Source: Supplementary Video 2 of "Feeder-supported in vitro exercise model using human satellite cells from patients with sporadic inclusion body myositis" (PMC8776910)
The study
The authors grow human myotubes (muscle cells formed by fusion of myoblasts) on a layer of mouse 3T3L1 fibroblasts (feeder cells), apply electrical pulse stimulation (EPS), and compare myotubes from healthy donors with those from patients with sporadic inclusion body myositis (sIBM), a progressive muscle disease.

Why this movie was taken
It shows the patient-derived cells, as the red label "sIBM myotubes" says; a companion movie shows healthy control myotubes. Satellite cells from a patient biopsy were differentiated on the feeders for 7–8 days, then given EPS (1 Hz, 4 ms pulses, 20 V/25 mm) for 24 h in total, in three 8 h sessions. According to the methods, movies were taken during the last ~15 min of EPS with a 20× objective. Transmitted-light grey image, single panel, no fluorescent marker. Mouse fibroblasts share the dish with the human myotubes. Which patient is shown, the frame interval and the scale are not stated; no clock or scale bar is visible in the frames supplied.

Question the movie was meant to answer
How do patient-derived myotubes behave during electrical stimulation; is there any movement, and if so where and with what timing?

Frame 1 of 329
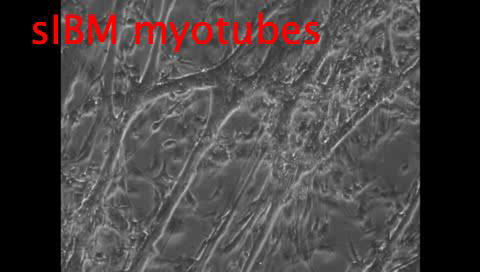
Patient satellite cells have fused here into multinucleated myotubes, anchored on a mouse fibroblast layer that in this kind of culture supplies matrix and secreted factors and helps contracting cells stay attached. In a competent myotube, each pulse depolarises the membrane, voltage sensors (DHPR) open RyR1 channels in the sarcoplasmic reticulum, and released calcium binds troponin so that myosin can pull on actin. SERCA pumps then clear the calcium and the cell relaxes. At 1 Hz there is ample time for separate twitches, so shortening locked to the pulses would indicate that excitation, calcium release and sarcomeres all work, whereas slow or irregular movement would point to spontaneous activity or cell crawling.

The culture has reached the elongated, differentiated stage: long, smooth-edged myotubes, their borders made visible by refraction, run mostly parallel, and one bends and seems to branch or cross a neighbour. The flatter areas between them are probably feeder cells, and the crowded granular region beside the long straight myotube may be overlapping cells, vesicles or debris. Myotubes look intact and attached after many hours of stimulation, but neither striations nor nuclei can be resolved. One frame cannot show whether any cell is contracting, nor does this morphology by itself reveal sIBM pathology.

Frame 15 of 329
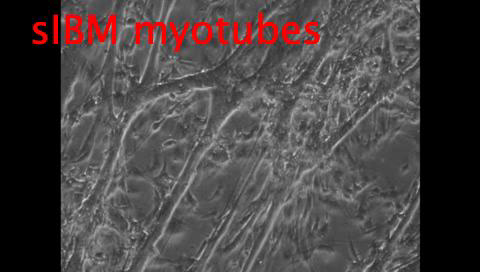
The myotubes twitch for the first time late in this interval. Until frame 11 they are at rest. At frame 12 the crowded patch and its fold tip start to slide along the axis of the straight myotube, away from the slender cells, and within two or three frames they have moved about a tenth of a myotube's width. The straight myotube's edge moves the same way by roughly half as much. In the same frame the bent myotube's arm near the branch is drawn the opposite way, toward its bend. The feeder areas farther off stay almost still, which argues against stage movement.

A pull that is fast, directed along the myotubes and simultaneous at two sites fits a shared depolarisation opening RyR1 and letting sarcomeres shorten. Fibroblast traction would be much slower. The force is probably passed through adhesions, so overlapping cells and the converging slender cells are carried along. Relaxation has not begun by the end, and one event cannot be tied to a 1 Hz pulse.

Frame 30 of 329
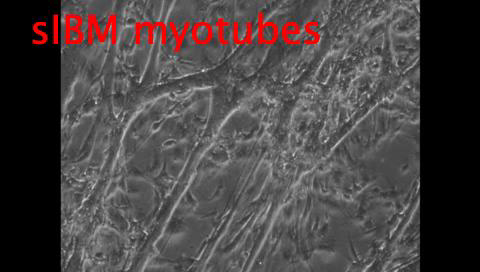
The myotubes relax after the contraction that began in the last interval. The crowded patch and fold tip hold their shortened position until about frame 19, then slide back along the straight myotube's axis. They are half recovered by about frame 24 and have some four fifths of the way behind them by frame 30. The bent myotube's arm recoils at the same pace in the opposite sense, so both are returning from the same event.

Shortening took two or three frames, whereas the return takes more than ten. This asymmetry is typical of a muscle twitch: calcium release is nearly instantaneous, but relaxation waits for SERCA to clear calcium and for crossbridges to detach, while the stretched matrix and neighbouring cells pull the myotubes back. The slender cells return most slowly, as expected of tissue that is mainly dragged and recoils viscoelastically. The direction reverses along the same line, so fibroblast crawling or settling is unlikely. Whether the movement is paced or spontaneous still needs a second event.

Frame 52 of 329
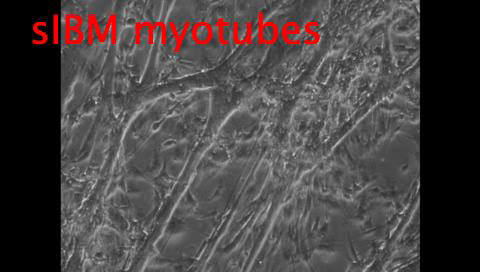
The myotubes finish relaxing and then twitch a second time. The crowded patch is back at its starting place before frame 41. At frame 42 it slides again along the straight myotube's axis, reaches the same displacement as before within two or three frames, holds it until about frame 49, and has begun to return by frame 52. The bent myotube's arm repeats its opposite pull toward the bend from the same frame.

The second event copies the first in place, direction, size and time course, so this is a repeating twitch rather than flicker or cell settling. It means that some cells in both places can be excited, release calcium and shorten, and that calcium was cleared well enough to restore the resting position in between. The onsets are 30 frames apart, which would be one second if the recording plays in real time at 30 frames per second. That rate is not stated, so locking to the 1 Hz pulses is suggested but needs more cycles.

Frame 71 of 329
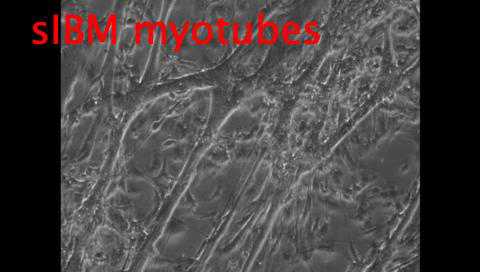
The myotubes relax and come to rest. The patch beside the straight myotube is already on its way back at frame 53, is half recovered by about frame 54, and reaches its resting position by frame 61. The straight myotube's edge and the slender cells follow a little later, and the bent myotube's arm swings back outward from its bend. From then until frame 71 nothing in the field moves measurably.

This quiet phase is informative. The cells have fully relaxed before any further contraction, so single twitches do not sum toward tetanus, and calcium is probably returning close to its resting level each time. It also shows no spontaneous contractions between the larger events. The small final snap into place at frame 61 coincides with an image refresh, so the last part of the recoil may look more abrupt than it was.

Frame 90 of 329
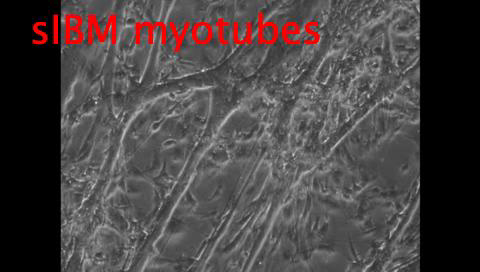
The myotubes twitch a third time, starting at frame 72, and mostly relax within the interval. The crowded patch again slides along the straight myotube's axis, peaks within two or three frames, is half recovered by about frame 84 and has a sixth of its displacement left at frame 90. The bent myotube's arm is pulled toward its bend in step.

Three onsets at equal spacing make pacing much more likely than spontaneous contraction, which in cultured myotubes tends to be irregular and need not coincide in separate cells. Image refresh cannot be the cause, because it recurs every 12 frames while the twitches come every 30. Each pulse of the field would depolarise both myotubes at once, which explains their common onset.

The cells also tolerate the activity. No myotube rounds up, blebs, peels off or stays progressively shortened, so there is no sign of calcium overload or contracture late in this long stimulation.

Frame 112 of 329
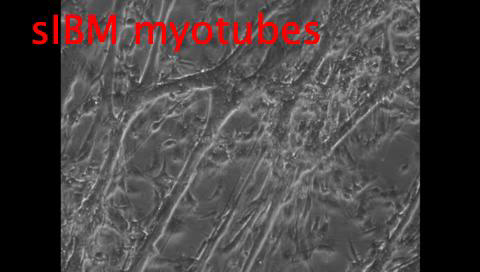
The myotubes complete their relaxation, rest, and twitch for a fourth time at frame 102. The crowded patch moves along the straight myotube's axis as before, holds its displacement for several frames, and is about a third of the way back at frame 112. What looks like softening and rearrangement of its granules is this displacement, because the fold tip opens from compact granules into a loop as it is dragged. The bent myotube's arm is still drawn toward its bend at the same time.

The patch and the bent myotube move in opposite directions and start together. If one cell were simply towing the other through the overlapping cells, both should move the same way. Their movements are better explained by two separate contractile segments, each shortening along its own axis and stretching the tissue between them, and both excited by a shared stimulus. The slender cells move with the patch, so they are probably carried passively.

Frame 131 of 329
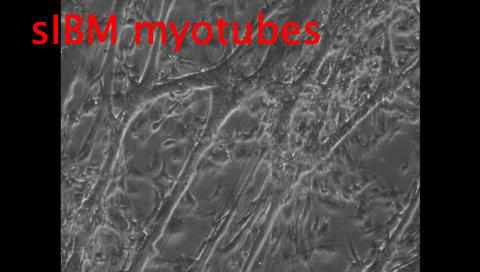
The myotubes relax through the first part of this interval and then rest. At frame 113 the crowded patch still holds more than half of its displacement. It slides back toward the slender cells, is over four fifths recovered by frame 120, and is at its resting place from frame 121. The granules look crisp again because they have stopped moving. The bent myotube's arm returns with it, whereas the straight myotube's edge and especially the slender cells trail behind.

That order says where the force arises. The region that moves most also relaxes first, as expected near an active segment whose crossbridges let go when calcium falls, while cells attached at a distance recoil through their own viscous and elastic properties. From frame 121 to 131 no cell moves measurably, so the preparation again starts its next cycle from full relaxation.

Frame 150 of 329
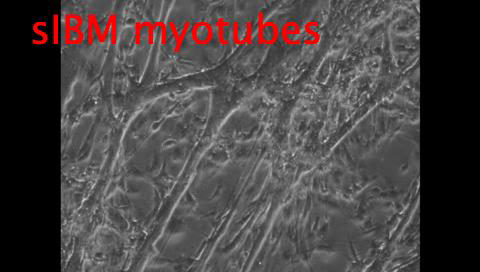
The myotubes twitch a fifth time. At frame 132 the crowded patch and fold tip set off along the straight myotube's axis, reach nine tenths of their full displacement one frame later, hold it for several frames, and have recovered all but about a sixth by frame 150. The bent myotube's arm moves toward its bend and back on the same schedule. The myotube running through the middle of the field hardly moves, and flat feeder areas away from the active sites show almost nothing.

The movement is therefore strong where particular myotubes lie and weak elsewhere. Neighbouring myotubes see the same field, so the difference probably reflects how far each has assembled sarcomeres and release sites, or how firmly it is anchored. Sarcomere shortening is the only thing this view can report: a quiet myotube may still release calcium without moving.

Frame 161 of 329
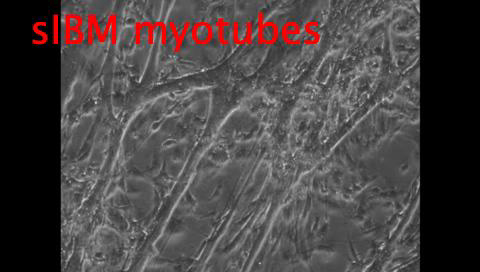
The myotubes finish relaxing and rest. At frame 151 the crowded patch has only about an eighth of its displacement left, the straight myotube's edge somewhat more and the slender cells more still; by frame 161 all are at their resting positions. The bent myotube's arm has also settled back.

No new contraction starts here, and that fits the pattern so far, because about 30 frames have separated each onset from the next and the last was at frame 132. The slow last part of the return is probably passive: once SERCA has lowered calcium and crossbridges have detached, the stretched feeder layer and matrix still need time to recoil. Resting myotubes keep their length from cycle to cycle, so relaxation is complete rather than leaving a growing contracture.

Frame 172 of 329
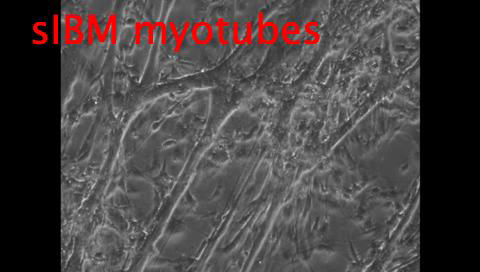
The myotubes twitch a sixth time, on schedule. At frame 162 the crowded patch and fold tip begin to slide along the straight myotube's axis; the straight myotube's edge goes with them over a shorter distance, and the bent myotube's arm is pulled the opposite way toward its bend. The patch has started back by frame 172, with about seven tenths of its displacement left, while the slender cells are still at their full excursion.

This is the sequence expected of an evoked twitch: a quick pull, a short hold while calcium keeps troponin occupied, then a slower recoil as SERCA clears it. The slender cells respond late and stay displaced longer, which suggests that they are hauled along by the patch rather than contracting on their own. The repeated even spacing favours pacing over spontaneous activity, although no pulse marker is visible.

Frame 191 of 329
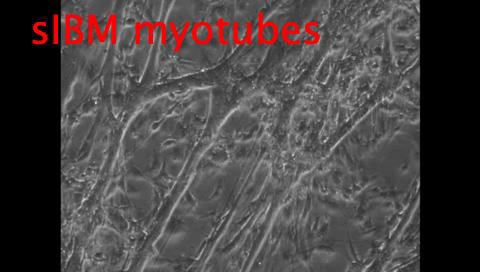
The myotubes relax and then rest. The crowded patch is about halfway back at frame 173 and nearly all the way by frame 180, with the fold tip closing again beside the straight myotube; from then to frame 191 nothing moves measurably. The straight myotube's edge and the bent myotube's arm return as well, and the slender cells come last.

The fold tip's new position beside the straight myotube is therefore the resting one, reached by recoil after a twitch, and not slow settling or a fibroblast tug. Each relaxation ends at the same arrangement, apart from a very slow drift that moves the whole field together and so comes from the stage or dish. Calcium removal and elastic recoil are evidently keeping up with the rate at which the cells are being activated.

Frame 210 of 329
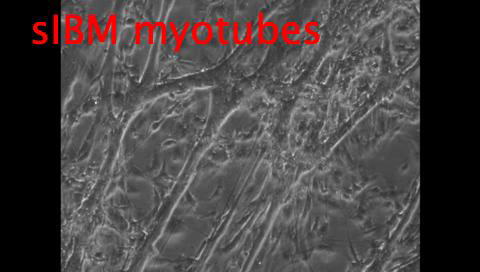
The myotubes twitch a seventh time, from frame 192, and largely relax by frame 210. The fold tip opens from compact granules into a rounder loop as the crowded patch is pulled along the straight myotube's axis, then regains its earlier form as the patch returns. The straight myotube's edge moves with it over about half the distance, and the bent myotube's arm makes its opposite excursion.

The displacement is within about a tenth of that in the first cycle, so over these repeats the cells neither fade nor build up force measurably. In a muscle cell, steady twitches need calcium to be returned to the sarcoplasmic reticulum between events and enough ATP for both SERCA and myosin. These patient-derived myotubes manage this late in a long stimulation, at least over the short stretch filmed.

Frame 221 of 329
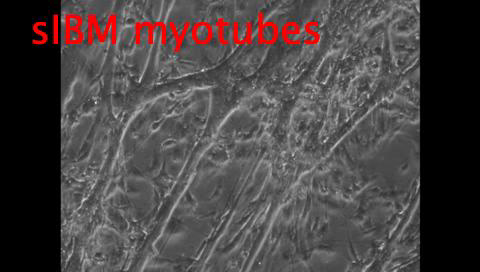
The myotubes rest between twitches. At frame 211 the crowded patch still has about an eighth of its displacement to recover and the slender cells nearly a third; both reach their resting place by the end of the interval. The straight myotube's edge and the bent myotube's arm also settle, and no new pull begins by frame 221.

The rest is as informative as the twitches. Nothing contracts out of turn, so the activity looks driven and not spontaneous, and the myotubes return to full length before the next event. Such quiet gaps also show that the cells are not held in tonic contraction by calcium leaking into the cytoplasm, which might be expected if prolonged stimulation had damaged their membranes. Only the mechanical state is visible, so a small residual calcium elevation below the threshold for shortening cannot be excluded.

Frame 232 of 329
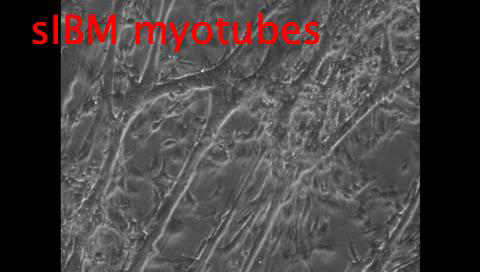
The myotubes twitch an eighth time, beginning at frame 222. The granules at the fold tip dim and open into a rounder loop because the patch is pulled along the straight myotube's axis. The patch holds for several frames and is about a third of the way back by frame 232. The straight myotube's edge shifts in the same direction, and the bent myotube's arm is drawn toward its bend.

The movement varies along the straight myotube: greatest beside the crowded patch, smaller toward the slender cells, and smaller again farther along beyond the fold. Tissue ahead of the patch is therefore compressed while tissue behind it is stretched. The active segment probably lies along the stretch from the patch to the region beyond the fold, and the slender cells are pulled out behind it. Sarcomeres cannot be seen, so the exact cell that contracts under these overlapping layers remains uncertain.

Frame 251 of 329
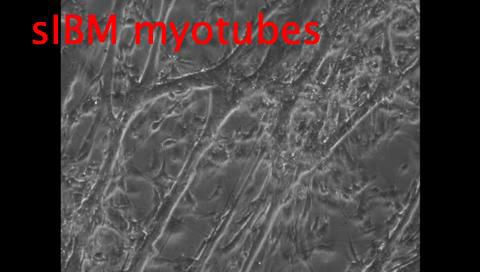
The myotubes relax and then rest. At frame 233 the crowded patch still has more than half of its displacement. It slides back until the fold tip regains its compact granules, and it reaches rest well before frame 251. Granules and borders elsewhere in the patch sharpen at about the same time because the whole patch stops moving together. The bent myotube's arm returns outward from its bend and stays there.

The change in the fold tip is thus real recoil, and the compact form marks the relaxed state. Overlapping cells keep their neighbours from cycle to cycle, so the pull strains the layer elastically without tearing adhesions or rearranging cells. Such repeated, reversible strain is what the feeder layer has to withstand for the myotubes to stay attached; the movie shows that it does so here but does not show which adhesion molecules carry the load.

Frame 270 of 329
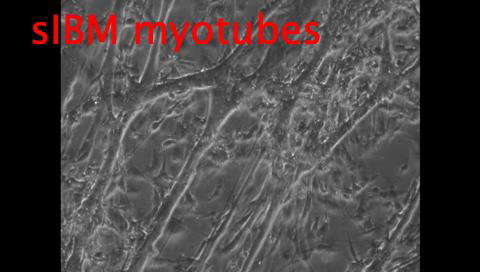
The myotubes twitch a ninth time, starting at frame 252. The fold tip's compact granules give way to the rounder loop within two frames as the patch is pulled along the straight myotube's axis. They re-form as the patch comes back, with about a sixth of the displacement left at frame 270. The straight myotube's edge moves with the patch, the slender cells follow, and the bent myotube's arm makes its simultaneous opposite excursion.

The spacing of onsets is still 30 frames, with no cycle missed, which spontaneous calcium oscillations would hardly keep up in two separate places. Field pacing that excites both cells at once is the simplest cause. A response to every pulse also implies that the membrane recovers its excitability, and the sarcoplasmic reticulum its calcium, within each interval. How much calcium is released cannot be read from movement.

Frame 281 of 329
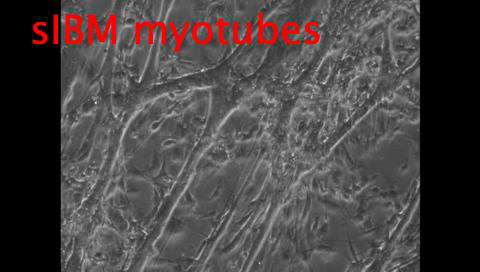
The myotubes complete their relaxation and rest. At frame 271 the crowded patch retains about an eighth of its displacement, the straight myotube's edge a fifth and the slender cells a third; by frame 281 they are back at rest, as is the bent myotube's arm. The fold tip ends in its compact, relaxed form, and neighbouring membranes come to rest with it.

The different lags again separate the active region from what is attached to it, since the patch is almost still while the slender cells are finishing their recoil. Changes in granule sharpness without travel here are partly image refresh, but the coordinated return is not. The pause before the next event is long enough for complete mechanical relaxation, so these cells have time in reserve at this rate of activation.

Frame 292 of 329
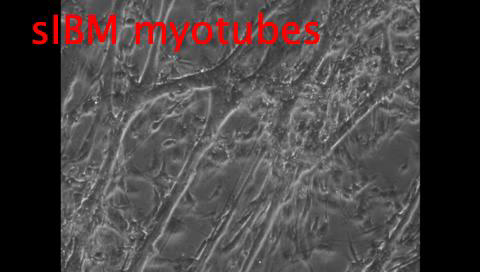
The myotubes twitch a tenth time, from frame 282. The crowded patch is pulled along the straight myotube's axis and the fold tip opens into its loop almost at once. The patch holds this position for several frames and is about three tenths of the way back by frame 292. The straight myotube's edge and slender cells shift the same way, and the bent myotube's arm is drawn toward its bend.

The loop outlasts the abrupt onset because a twitch has a plateau and a slow relaxation; the interval simply ends before recovery is complete. In other work, human myotubes contract poorly under stimulation, partly because they are flat and adhere firmly (PMC6695424), and mouse fibroblast feeders markedly improve this (PMC9395423). The small excursions here fit cells that shorten against such adhesion. Displacement is not force, however, and a firmly anchored myotube could pull hard while moving little.

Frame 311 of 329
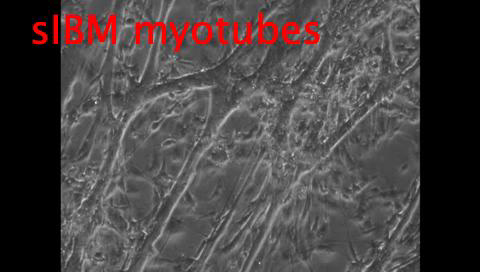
The myotubes relax and rest. At frame 293 the crowded patch is about halfway back. The granules where the slender cells converge blur as they travel with it, then sharpen at their starting place, and the fold tip closes from its loop into compact granules. The straight myotube's edge, the slender cells and the bent myotube's arm also return, and from about frame 301 to 311 nothing moves measurably.

The blurring and sharpening at two parts of the patch are one event, the recoil of a contracted region and the cells attached to it. The slender cells' borders do move with the granules, though less and later, as expected if force reaches them through adhesions. The resting arrangement matches that of earlier cycles once the slow drift of the whole field is allowed for, so repeated twitching has not lengthened, detached or rearranged these cells.

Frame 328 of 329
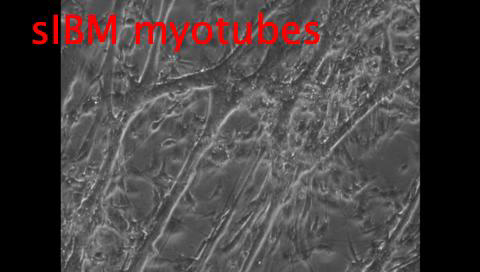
The myotubes twitch for the eleventh time, at frame 312, and are four fifths relaxed by frame 328. The fold tip's compact granules open into the rounder loop as the crowded patch is pulled along the straight myotube's axis, then close as it returns. The straight myotube's edge and the slender cells move with it by smaller amounts, and the bent myotube's arm is drawn the opposite way, toward its bend, in the same frames.

This ends a regular series with onsets 30 frames apart, no cycle missed and nearly constant size. Image refresh recurs every 12 frames, so it cannot produce this rhythm. Excitation by the stimulating pulses, calcium release through RyR1, sarcomere shortening and SERCA-driven relaxation explain it best, and 30 frames equals the 1 Hz pulse interval if the film plays in real time at 30 frames per second, which is not stated.

Contraction is confined to some myotubes; the quiet of others cannot be assigned to disease.

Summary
Patient-derived myotubes on mouse feeders twitch rhythmically throughout the movie. Eleven contractions begin at frames 12, 42, 72 and so on to 312, exactly 30 frames apart. In each, the crowded patch beside the straight myotube slides along that myotube's axis by about a tenth of a myotube's width. It gets there within two or three frames and holds for about five more. It is half recovered some 12 frames after onset and fully at rest before the next twitch. The straight myotube's edge and the slender cells follow by about half as much, the slender cells with a lag. The bent myotube's arm near the branch is pulled the opposite way, toward its bend, in the same frames. Quick shortening with slower recoil fits calcium release through RyR1, then clearance by SERCA. Image refresh is not the cause: it recurs every 12 frames, not every 30. The cells stay attached, without rounding, blebbing or progressive shortening; a slow drift moves the whole field together.

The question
Yes, the myotubes move. Movement is greatest in the crowded patch (frames 41 to 46 show it well), clear in the straight and bent myotubes and the slender cells, and close to absent in the central myotube and the flat feeder areas. The timing is strictly periodic, with rest from roughly 25 to 30 frames after each onset. If playback is real time at 30 frames per second, the rhythm is 1 Hz and half-relaxation takes about 0.4 s; the frame rate is not stated and no pulse marker is visible, so locking to EPS is very likely but not proven. The control movie shows the same 30-frame rhythm, a similar half-relaxation and similar peak displacement. Its twitches start at a different frame (5, then every 30) although its refresh frames are the same, which again separates twitch from compression. One field per group cannot show whether sIBM myotubes are weaker, and displacement is not force.

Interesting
First, the patch and the bent myotube start together but pull in opposite directions, so one is not simply towing the other. There are probably two active segments excited by the same field, stretching the tissue between them. Confidence is moderate to high. Calcium imaging with a pulse marker would show whether both fire; changing EPS to 0.5 or 2 Hz and switching it off would test the locking.

Second, movement is patchy. The field reaches all the cells, yet the central myotube barely moves. Sarcomere maturity, calcium release or anchorage may differ; human myotubes are known to adhere firmly and contract poorly (PMC6695424), and fibroblast feeders improve contraction (PMC9395423). Confidence is high that motion differs, low about why. Calcium imaging during EPS, then α-actinin and RyR1 staining of the same cells, would separate these.

Third, no cycle drops out, and displacement stays within about a tenth of its first value over eleven twitches, late in a 24 h stimulation. Calcium reuptake and energy supply therefore keep pace at this rate. Confidence is moderate for these few cycles and low for the whole stimulation. Force and calcium recordings from start to end of EPS, with dantrolene or blebbistatin as controls, would test this and show whether patient cells fatigue sooner.

